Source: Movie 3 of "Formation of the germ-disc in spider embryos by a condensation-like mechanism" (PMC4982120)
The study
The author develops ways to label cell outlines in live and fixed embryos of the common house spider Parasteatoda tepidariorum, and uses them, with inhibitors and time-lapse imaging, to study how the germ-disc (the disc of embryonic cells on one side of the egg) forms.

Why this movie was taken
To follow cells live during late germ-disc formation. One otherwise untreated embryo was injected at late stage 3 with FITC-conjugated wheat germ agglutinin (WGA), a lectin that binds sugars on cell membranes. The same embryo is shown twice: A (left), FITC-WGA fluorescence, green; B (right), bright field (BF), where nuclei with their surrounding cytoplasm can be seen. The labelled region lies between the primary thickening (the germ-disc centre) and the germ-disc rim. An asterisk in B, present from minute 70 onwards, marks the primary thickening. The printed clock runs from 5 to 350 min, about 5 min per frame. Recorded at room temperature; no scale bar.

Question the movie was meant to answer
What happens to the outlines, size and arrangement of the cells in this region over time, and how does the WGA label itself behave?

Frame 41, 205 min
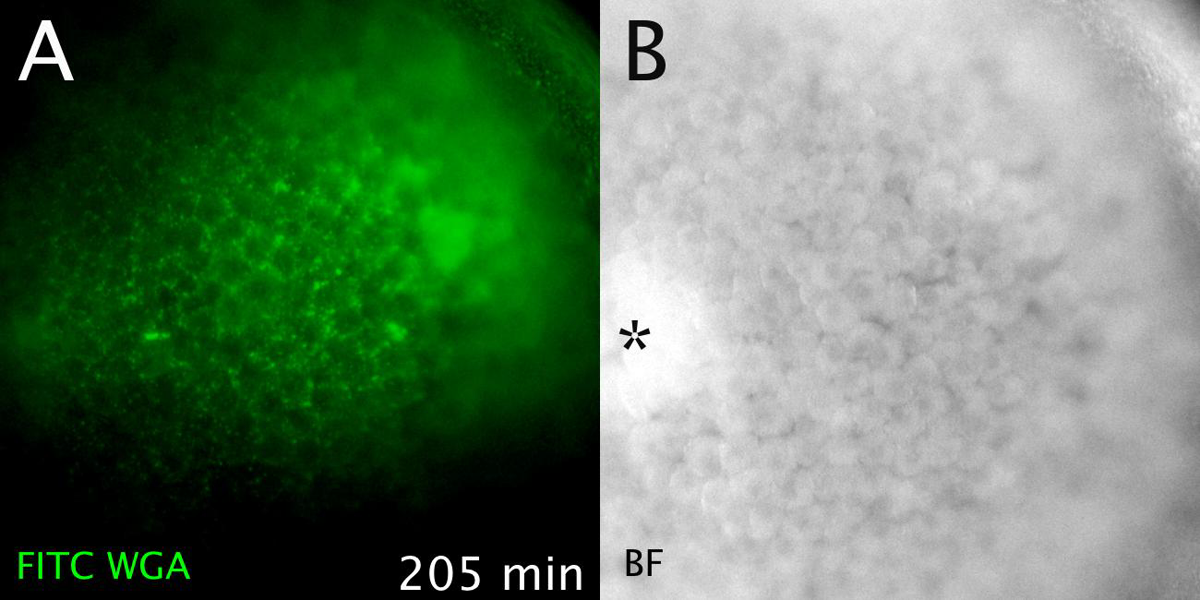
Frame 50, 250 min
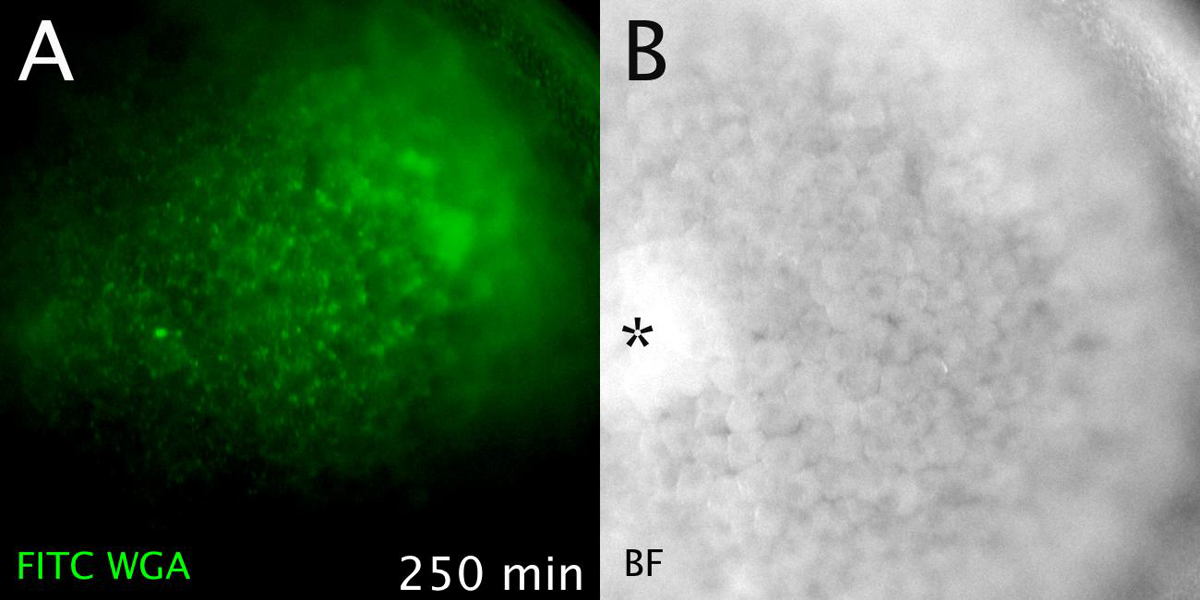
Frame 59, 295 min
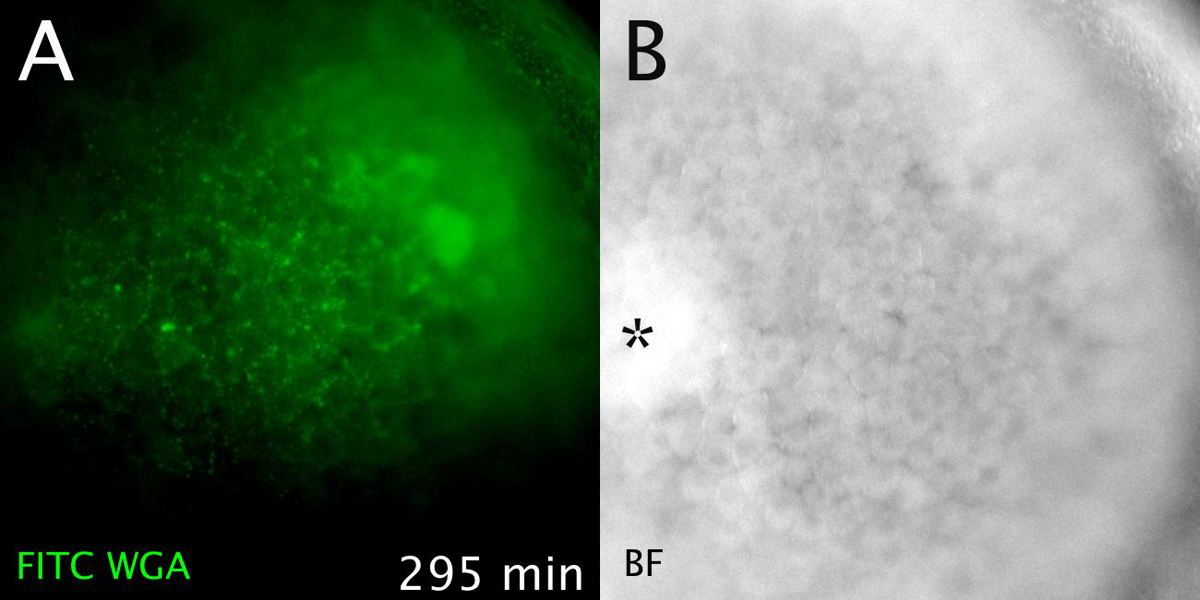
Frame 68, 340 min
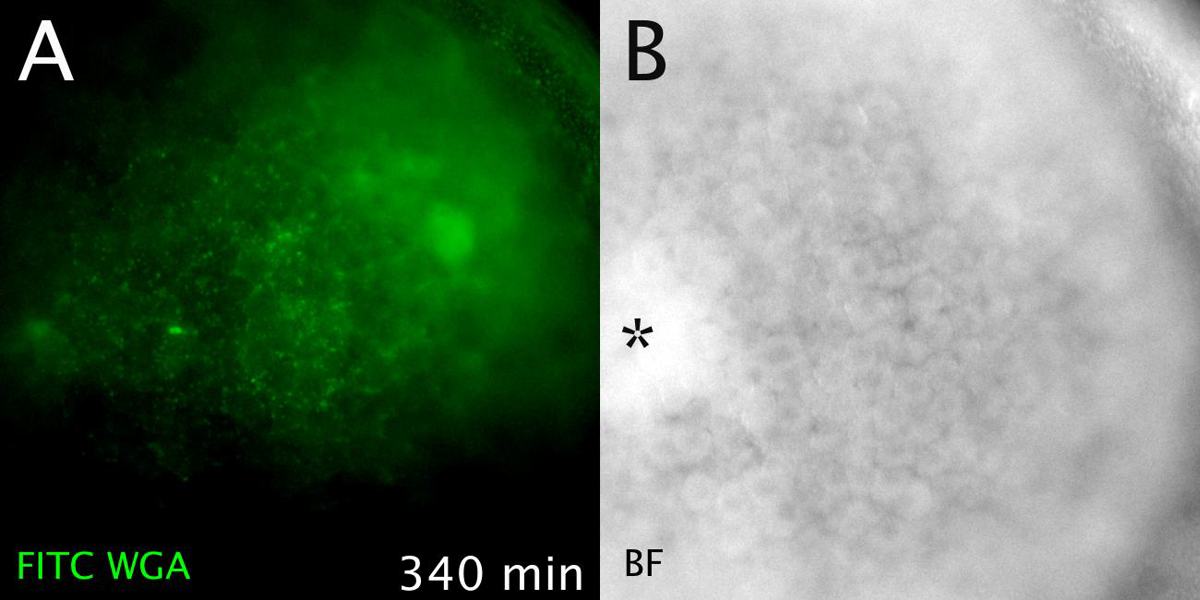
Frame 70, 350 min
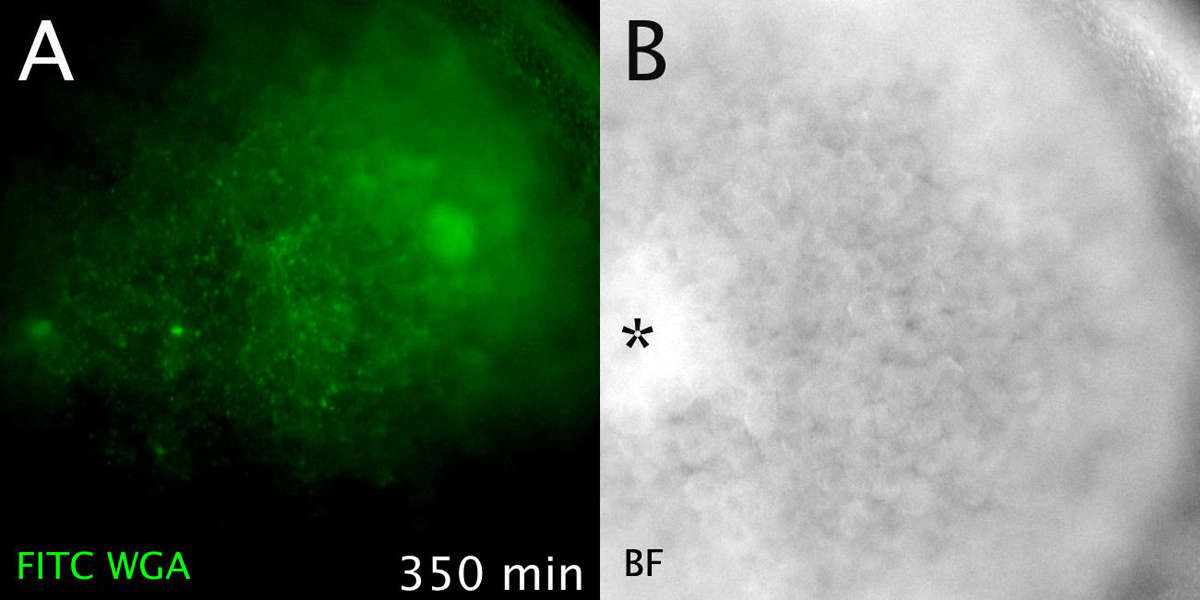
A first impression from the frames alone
WGA signal emerges at the primary thickening and becomes a compact spot. Seen: from about 180-190 min a faint diffuse WGA glow lies where bright field marks the thickening. By 330-350 min it is a distinct rounded spot, while WGA elsewhere gets finer and dimmer. The notes mention only a spot that sharpens beside the thickening. Known: cells, including the cumulus, internalise at the germ-disc centre. Inference: cells that internalised may have carried endocytosed lectin inward, so WGA would act as an accidental tracer of them, and the late sharpening could be gathering into a compact group or movement toward the focal plane. Alternatives are light scattered by the thick bright mass, lectin trapped in extracellular space at the blastopore-like centre, or drift bringing an old spot into view.

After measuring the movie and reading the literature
Lectin glow sharpens at the germ-disc centre
In one spider embryo, a faint lectin glow at the germ-disc centre tightens into a bright spot in the last hour of filming; it probably marks the already described pit where cone-shaped cells meet, and it gives no evidence that labelled cells have moved inside.

This concerns one spot in one embryo, filmed in a single plane. Whether the label lies inside cells, and at what depth, could not be tested.

The germ-disc of the house spider has a white central knot, the primary thickening, where narrow-topped cells crowd around a small pit. The first reader noticed lectin signal appearing there and proposed that cells moving inside had carried it with them.

Seen: in the last hour a compact bright spot stands at the asterisk, at (41,329) px. Its contrast climbs from about 19 to 51 between frames 58 and 70 while its surroundings dim. It ranks third of 108 local gains, over three field standard deviations. It is not global refocusing, saturation or a splice.

Two parts of the description need correcting. The glow does not begin at frame 36: curved lines and a haze are at the left edge from about frames 18-24, as the thickening drifts into view. And 'emerges' overstates it. From frame 56 to 68 the fitted width falls from about 15 to 9-10 px and the height doubles, but raw light within 20 px goes only from 72 to 76 thousand and within 35 px falls. The background-subtracted sum does rise, from 23 to 30, so some local gain is possible. A test for local focusing was mixed: nearby fine detail rises relative to brightness but not in absolute terms.

The paper's stills suggest what the place is. Two of the two captioned as showing the thickening have a bright lectin centre: Fig. 2e at stage 3 and Fig. S1e at stage 4, with cone-shaped cells radiating from it. A third lectin still, Fig. 5c, shows no identifiable centre. The text calls the structure a pore-like indentation. Movie 2 shows the pore as a dark dot that vanishes just before the cumulus leaves. Linking that closure to the tightening is inference: the embryos differ, and the asterisk hides the pore here.

Internalisation is not excluded. Thickening cells delaminate, related spiders internalise cumulus cells first at the centre, and the lectin is endocytosed. But fluorescent cells sinking below the surface were reported to disappear behind its scattering layer, the opposite of sharpening. Lectin trapped outside cells in the pit would look the same. Scattering by the white mass is unlikely for the late spot, since the bright-field patch stays broad.

Verdict: a real sharpening of a feature the paper already shows; the time course is undescribed in what I read and does not show internalisation. Z-stacks of a labelled embryo followed into stage 5 would decide it.

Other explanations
1) Internalised cells carrying endocytosed WGA inward (first reader). For: WGA is endocytosed; thickening cells delaminate during germ-disc formation; the 30 % aperture gain would allow some gathering of label. Against: in the Ets4 paper fluorescent cells became invisible once under the light-scattering surface layer, so label moving inward should blur, whereas this spot sharpens; no inward motion is visible. About 12 %. Test needed: z-stack or cumulus marker; cannot be run here.
2) Lectin or debris trapped in the pit, outside cells. For: it lies at the thickening; other WGA clumps exist (injection blob near (450,250), granule). Not separable at this resolution. About 18 %.
3) Scattering by the thick white mass. May explain the early haze. Against for the late spot: the bright-field patch stays broad (6,200-8,100 px) and its brightness flat while the WGA half-maximum area is 893 px at frame 64 and 482 px at frame 70. About 5 %.
How it sharpens (a separate question that cuts across the above): local focus or rotation versus true packing. For focus: the thickening drifted into view, raw light is conserved, nearby relative fine detail rises. Against: drift is nearly over by then (0-7 px per 10 frames), the granule keeps sigma 4.0-4.5 px, absolute nearby detail is flat, and detail at 50-100 px rose before the spot sharpened, then stayed level. About even.

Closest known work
PMC4982120 (source, opened): nearest; same stain, species and place, WGA-bright centre in 2 stills. Left as new: only that in one embryo the glow narrows to a spot over the last hour. PMC5574703 (Ets4, opened by keyword): thickening cells delaminate during germ-disc formation, and label in delaminated cells is hidden by the scattering surface layer; no WGA tracer found in the passages returned. PMC4618530 (Edgar 2015, opened by keyword): in Latrodectus cumulus cells internalise first through the central blastopore as apically constricted bottle cells, and CM-DiI injected through it marks the cumulus; different species and dye, and it lists this as undecided for Parasteatoda. PMC9535882 and PMC3141654: seen in search results, not opened.

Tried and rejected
Global refocus (fine contrast in the main field falls). Splice, duplicate frames, saturation. Free Gaussian tracking: many fits between frames 38 and 52 ran to their bounds, so bounded fits on 3-frame averages plus fixed apertures were used; widths before frame 56 remain poorly constrained. Local-focus test: mixed result. Bright-field view of the pore under the spot: hidden by the asterisk, only a dark notch beside it. Bright-field fine detail near the spot: not used, the asterisk edge lies close by. Movie 4 as scattering control: a rim clone, no thickening identifiable in the frames viewed, so uninformative. Searches for WGA as a tracer of internalising spider cells found only the source paper; titles and abstracts only.

